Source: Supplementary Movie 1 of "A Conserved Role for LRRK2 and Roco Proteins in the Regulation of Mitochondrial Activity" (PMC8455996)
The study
The authors use the social amoeba Dictyostelium discoideum, together with mouse RAW 264.7 macrophages, to study what Roco proteins and the related Parkinson's disease protein LRRK2 do in cells, including in development, light-directed migration and mitochondrial function. When starved, Dictyostelium cells aggregate into mounds, which can form mobile multicellular slugs and later fruiting bodies (a stalk with a spore head).

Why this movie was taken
It accompanies the slug migration experiments. It shows roco4- cells (roco4 knockout). Vegetative cells were washed, resuspended in phosphate buffer, and about 2x10^7 cells were spread on a 5 cm plate of 1.5% non-nutrient agar. Single panel, Stemi SV 11 (Zeiss) microscope, no fluorescent marker. The stated period is 8 h to 14 h after the onset of development. Images were taken at 1 per min and the movie was decimated by 3, so frames should be about 3 min apart; 146 frames at that spacing would be about 7.3 h, so exact timing is uncertain. No clock or scale bar is visible in the first and last frames.

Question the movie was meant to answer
How do the multicellular structures formed by roco4- cells change in shape and position over this period?

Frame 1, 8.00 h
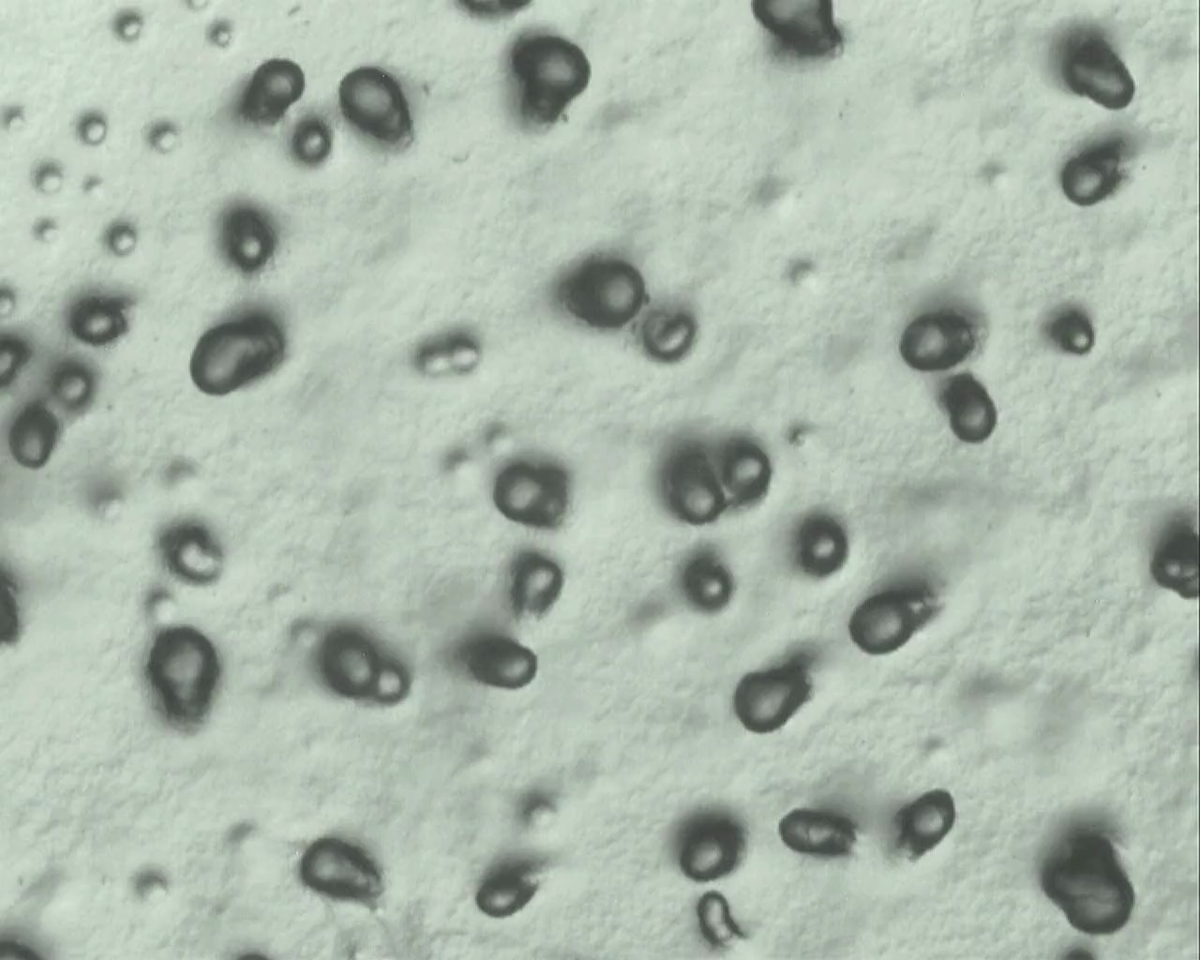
Starvation has turned thousands of solitary roco4- amoebae into separate multicellular bodies. In Dictyostelium generally, starving cells relay cAMP pulses, stream together chemotactically and adhere into mounds within an extracellular matrix. Prestalk cells then sort out to form a tip, which organises the prespore cells behind it; the mound elongates into a finger that either culminates directly or falls over and crawls as a slug, leaving a slime trail. Roco4 is a multidomain Roco-family kinase related to LRRK2, and earlier work linked its loss to poor prestalk gene expression and cellulose-deficient stalks. The movie tests whether mounds lacking it can elongate and move.

At this moment aggregation appears essentially over: compact, thick mounds that refract light strongly stand on largely cleared agar, with no obvious inflowing streams. They vary widely in size, so the aggregation territories probably recruited very different cell numbers. Many are round, but several are oval or have one blunt end and a narrower, ragged one, which suggests that polarity is emerging or that some are already short slugs. A few touch in pairs, which could mean either splitting or merging. A still image cannot show which bodies are moving, nor tell a raised tip from a trailing end.

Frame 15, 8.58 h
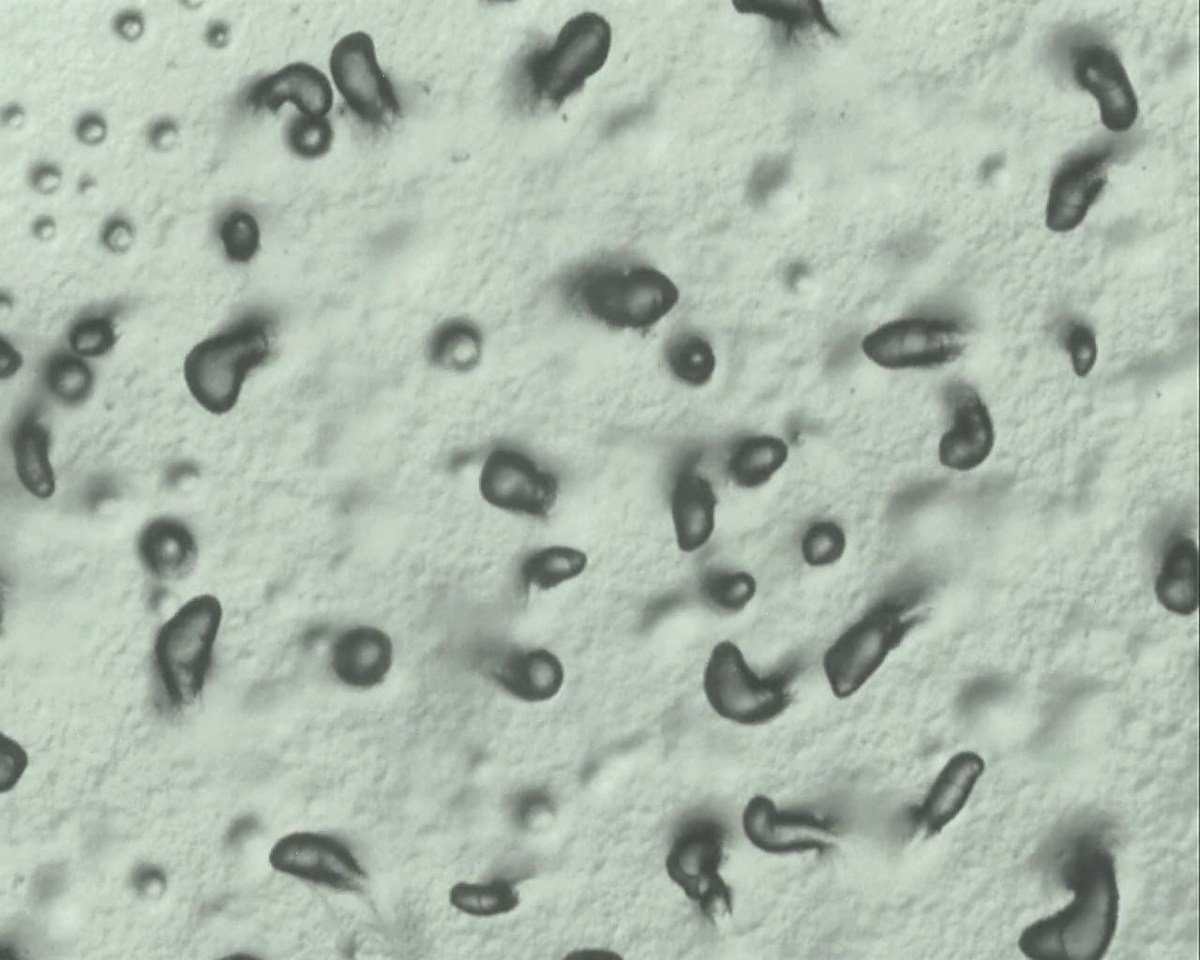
The roco4- mounds are turning into slugs, so loss of Roco4 does not prevent a mound from polarising, elongating and starting to crawl. Many of the compact bodies have lengthened, and their smooth, blunt ends advance while the ragged ends lag behind. This settles the earlier uncertainty: the smooth end is the front. In slugs generally, the prestalk tip emits cAMP waves, and cells throughout the body crawl toward it inside a slime sheath; the ragged rear is probably cells and sheath still stuck to the agar.

The fronts head in different directions, so the slugs share no obvious cue. Several bend into crescents, probably because the tip turns while the rear stays anchored.

Touching bodies have both outcomes: a small lobe is absorbed into its larger neighbour within about 15 minutes and a two-lobed mound rounds into one, whereas the central pair pulls apart as each member elongates. The smallest aggregates barely change, perhaps having too few cells to organise a tip.

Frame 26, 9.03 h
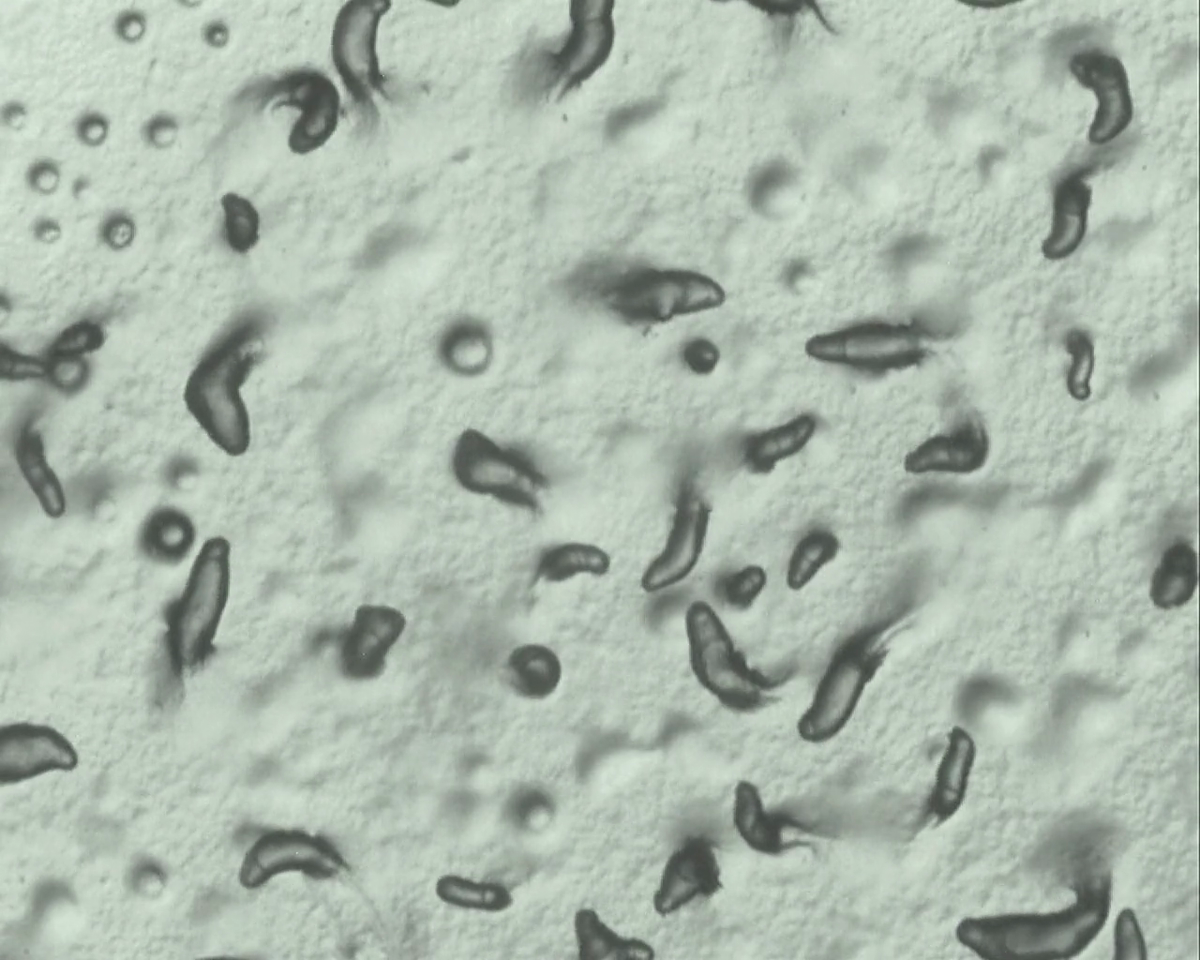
The roco4- slugs are now extending from the front faster than their rears follow, so they become longer and more slender as well as moving; most are now more than twice as long as wide. In the large central body the front advances about half a body length while the rear hardly shifts. In others the rear also comes forward, dragging a ragged tail, so these are truly migrating. Tracked fronts advance in every frame without stopping. However, cAMP waves in young slugs recur about every 4-5 min (PMC6478855), so frames about 3 min apart could not show a pulsed advance. Many fronts have tapered into a narrow cone, probably the prestalk tip; unlabelled cells cannot confirm this. Elongation probably reflects cells crawling forward and intercalating while the sheath constrains them sideways. Several fronts swing well off the original axis with the rear still in place, as expected if the tip steers.

Mounds are not synchronous: some round ones only now form a protruding end. One of these is smaller than a mound that stays round, so cell number alone does not set the timing, weakening my earlier suggestion. Round bodies could also be upright fingers seen end-on. One small mound has fused with the hooked slug it touched.

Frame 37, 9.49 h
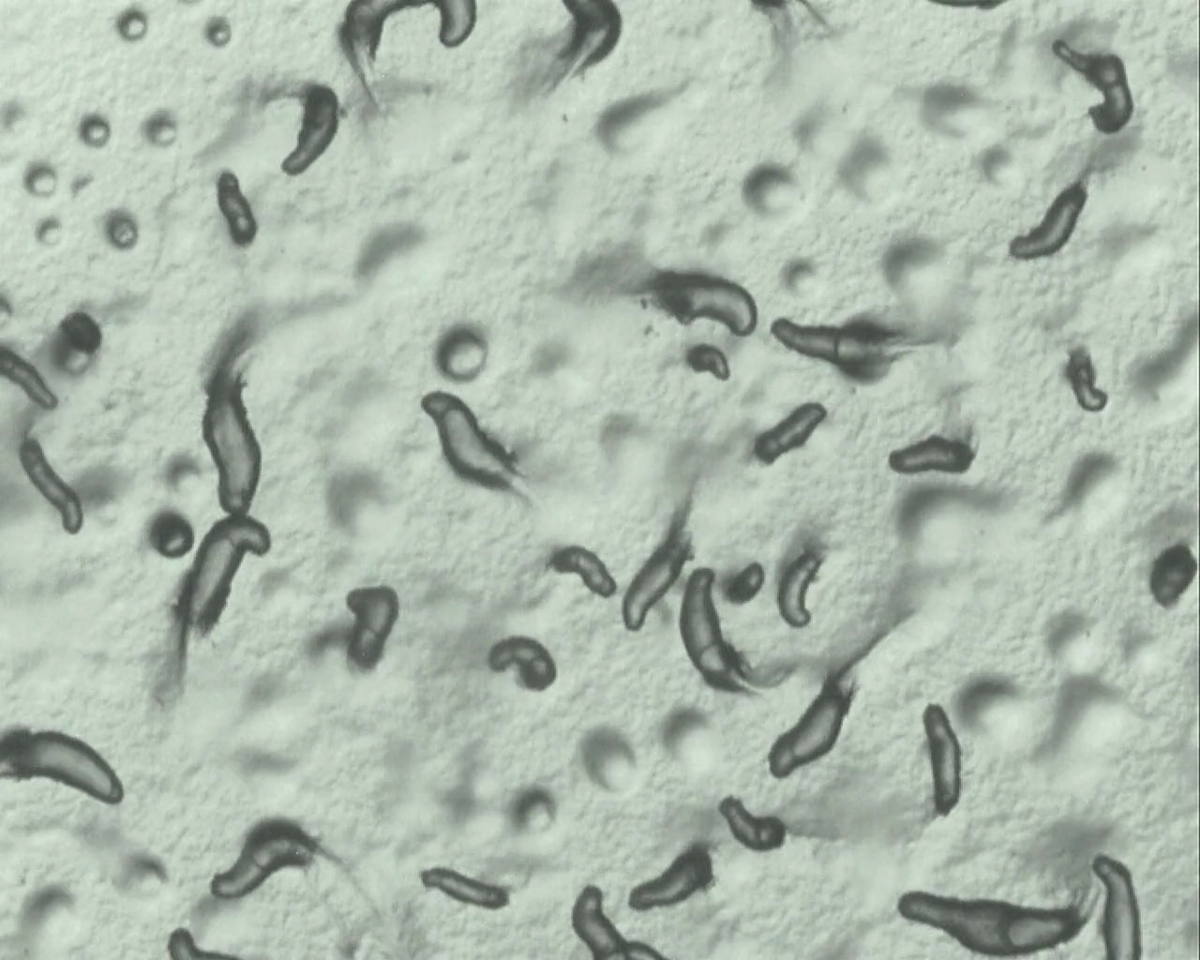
Rear retraction is beginning to catch up with frontal extension, so roco4- slugs are relocating as whole bodies rather than only stretching. The two large slugs to the left and right of centre have pulled their ragged rears forward, leaving thin strands behind, probably slime sheath and a few stranded cells. Larger slugs generally cover more ground than small ones, as in wild type in other studies.

Late mounds are also breaking symmetry: a round one near the centre becomes a comma, and a tiny one pushes out a nub, so small aggregates can form a polarised front after all, contrary to my first suggestion. Some other round bodies stay unchanged.

Two left-hand slugs meet head-on. The lower one's tip bends aside before visible contact, and they end up touching without fusing so far. This could be repulsion by a secreted signal, such as ammonia, or an ordinary turn.

Several slugs show a transverse line. In one it lags as the front lengthens, which suggests a sheath crease more than a prestalk-prespore boundary.

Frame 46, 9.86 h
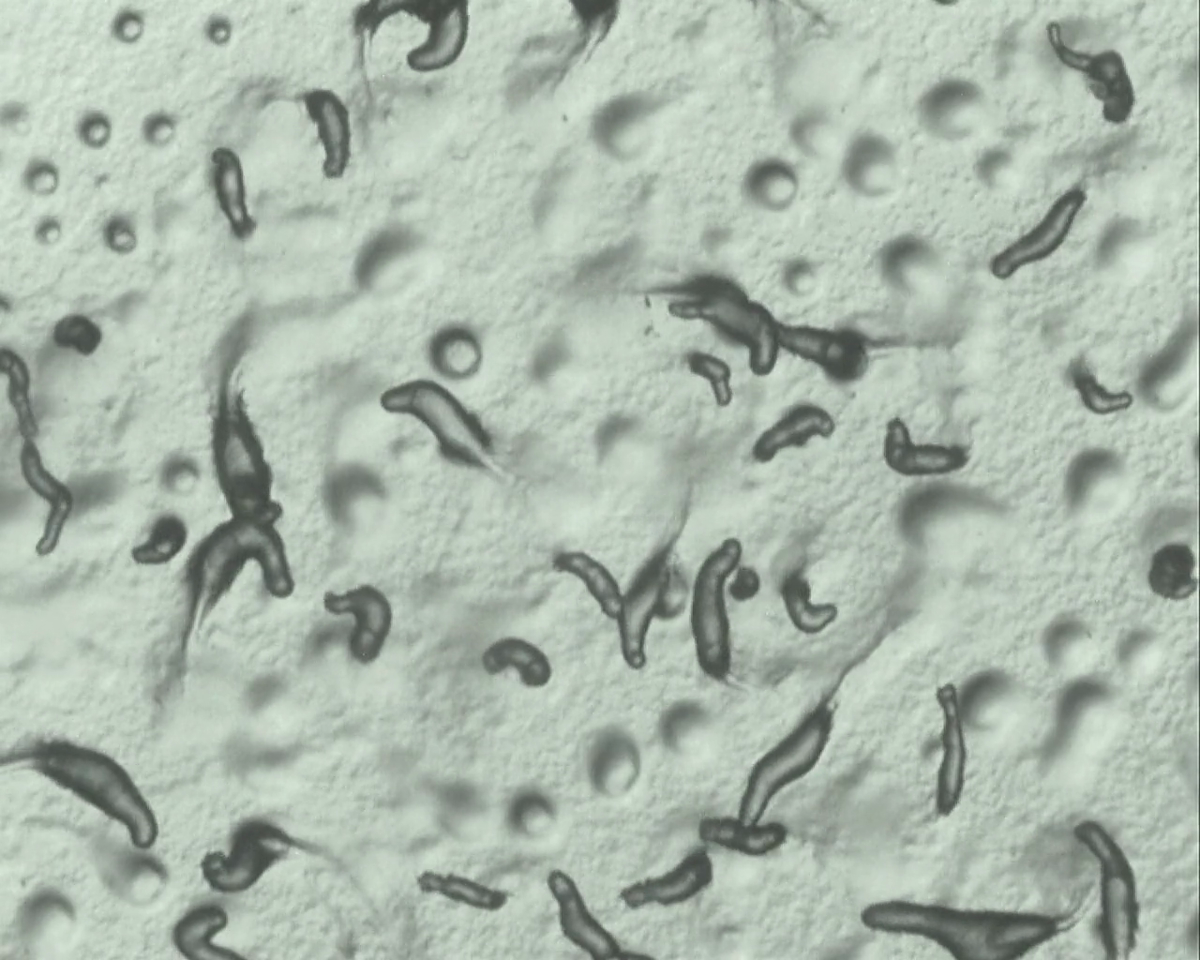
Collisions now redirect the roco4- slugs, whose tips mostly keep their independence after contact. In the left-hand pair, the lower slug's bent tip lengthens steadily until the body forms an inverted V. The upper slug stalls against that bend and eventually bulges sideways, probably because its cells keep pushing behind a blocked tip. A second opposing pair touches near the upper centre; one tip turns away while its partner abuts its flank, and a small arm starts growing backward from the rear of the turning slug. Elsewhere, fronts reach a neighbour's flank or rear. No full fusion is evident, although touching sheaths could conceal cell exchange. Physical obstruction now explains some steering as well as the proposed repellent does.

A formerly round mound at left pushes out a short finger, so symmetry breaking continues, unless an upright finger is tipping over. Meanwhile blurred rounded or column-like bodies have been appearing in places that held no sharp mound. They lie out of the plane of the crawling slugs, so they are probably raised fingers or bodies in another layer.

In the large lower-left slug, a narrow front advances beyond a transverse line that stays roughly fixed on the agar, further favouring a sheath crease over a tissue boundary.

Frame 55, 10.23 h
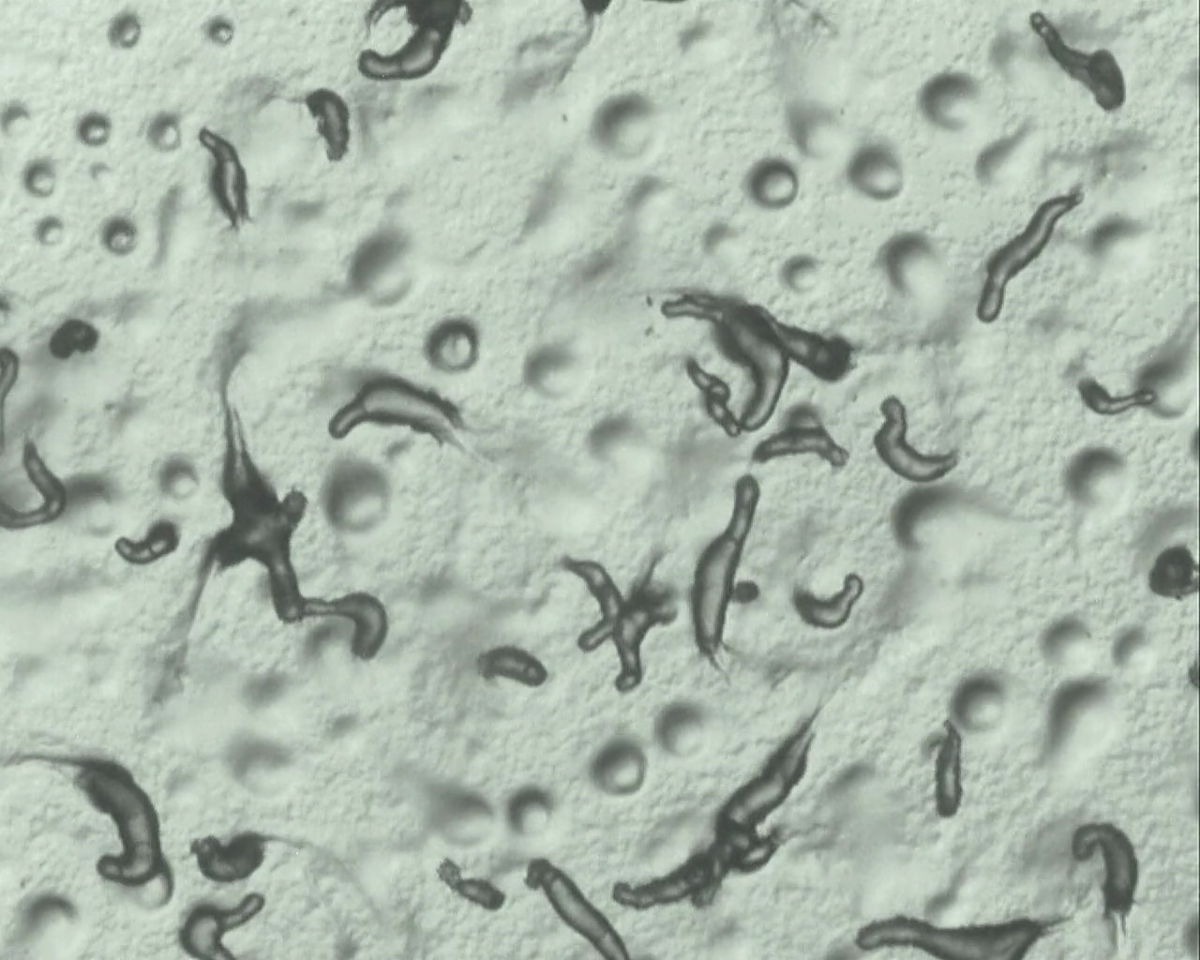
Collisions among the roco4- slugs now build multi-armed clusters, and some contacts may be becoming fusions. In the left-hand pair, the bodies draw into one dark mass with no visible boundary, leaving a pale, apparently emptied sheath where the lower slug's rear had been. This makes my earlier "no full fusion" less secure, though overlap could look the same. The lower slug's tip still extends, and the upper slug's bulge persists as a stub, so neither has clearly suppressed the other, as a dominant tip can in wild type.

That lower tip then meets the tip of a small hooked slug, which extends toward it; they touch at about 10.1 h and stay joined by a thin neck. Such head-on approach argues against strong tip repulsion, and cAMP attraction is possible. The lower-centre collision and the adjacent trio also sprout side arms, probably diverted tips.

Outcomes still differ. At the left edge, the upper slug's tip slides off the rear of the slug below, whose own front turns sideways. The large lower-left slug reaches a blurred round body at about 9.9 h and its tip hooks sharply aside, so bodies outside the sharp plane can also obstruct or attract a front. Unobstructed slugs keep migrating, pulling in their rears.

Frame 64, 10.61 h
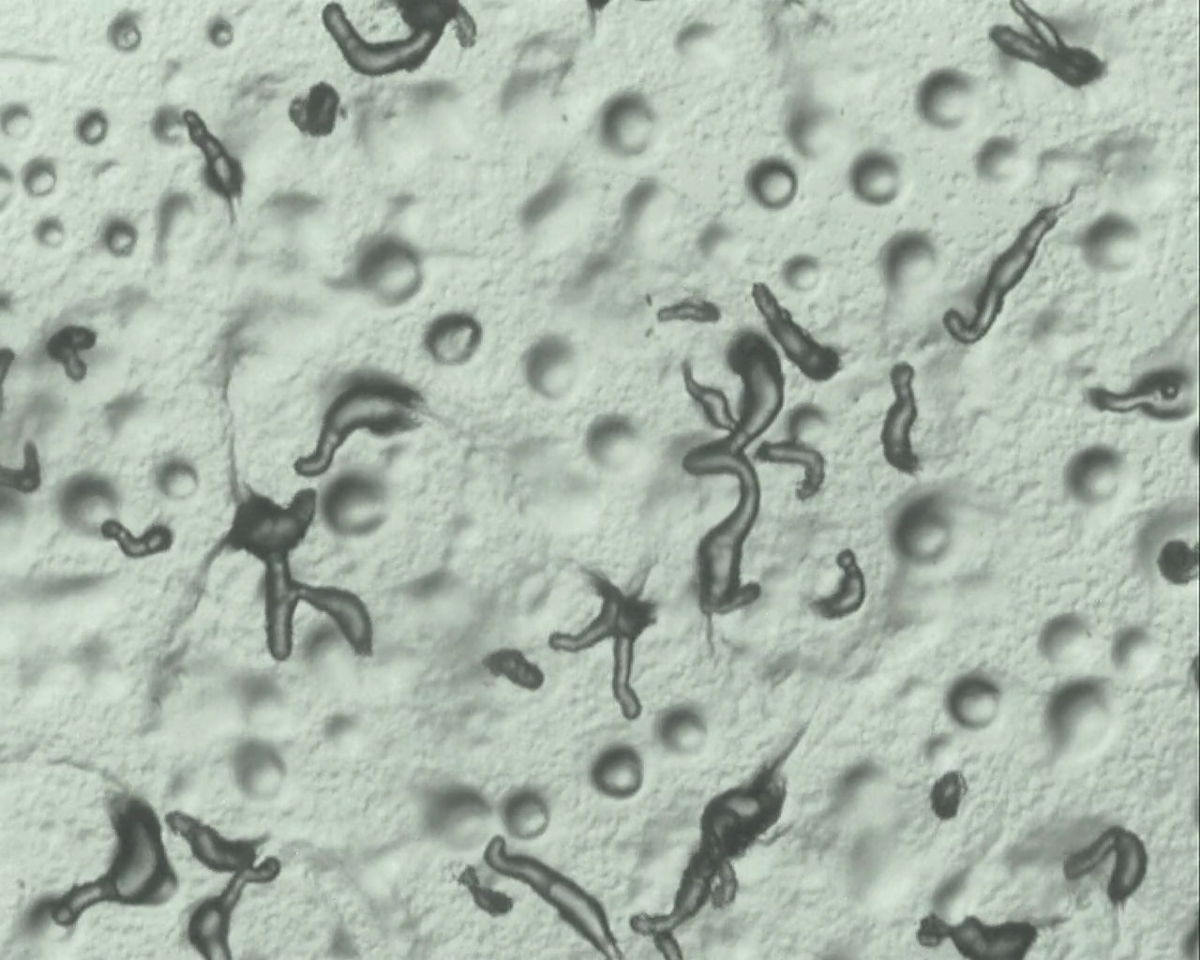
The roco4- slugs mostly preserve separate tips through collisions, and growth past a contact is what creates many of the branches. In the left-hand cluster, the lower tip advances beyond its junction with the hooked slug while that junction stays almost fixed, so the neck now meets its flank. This weakens my suggestion that mutual attraction was leading to tip fusion; adhesion or a narrow cell bridge remains possible.

The large central slug meets a descending tip head-on at about 10.4 h, then bends sharply sideways and keeps extending, probably because it is blocked. At its rear it now touches a small round mound, which elongates alongside it. Above, the older collision comes apart: the abutting slug backs off, and the small arm that had grown from the other slug's rear separates at about 10.45 h, so one slug sheds part of itself as an independent fragment.

The star-shaped cluster withdraws one arm while two others lengthen, consistent with cells being redistributed toward the surviving tips. Meanwhile, a few slugs shorten markedly, including two at lower right; they may be contracting, pausing or lifting off the agar, so this alone does not show culmination.

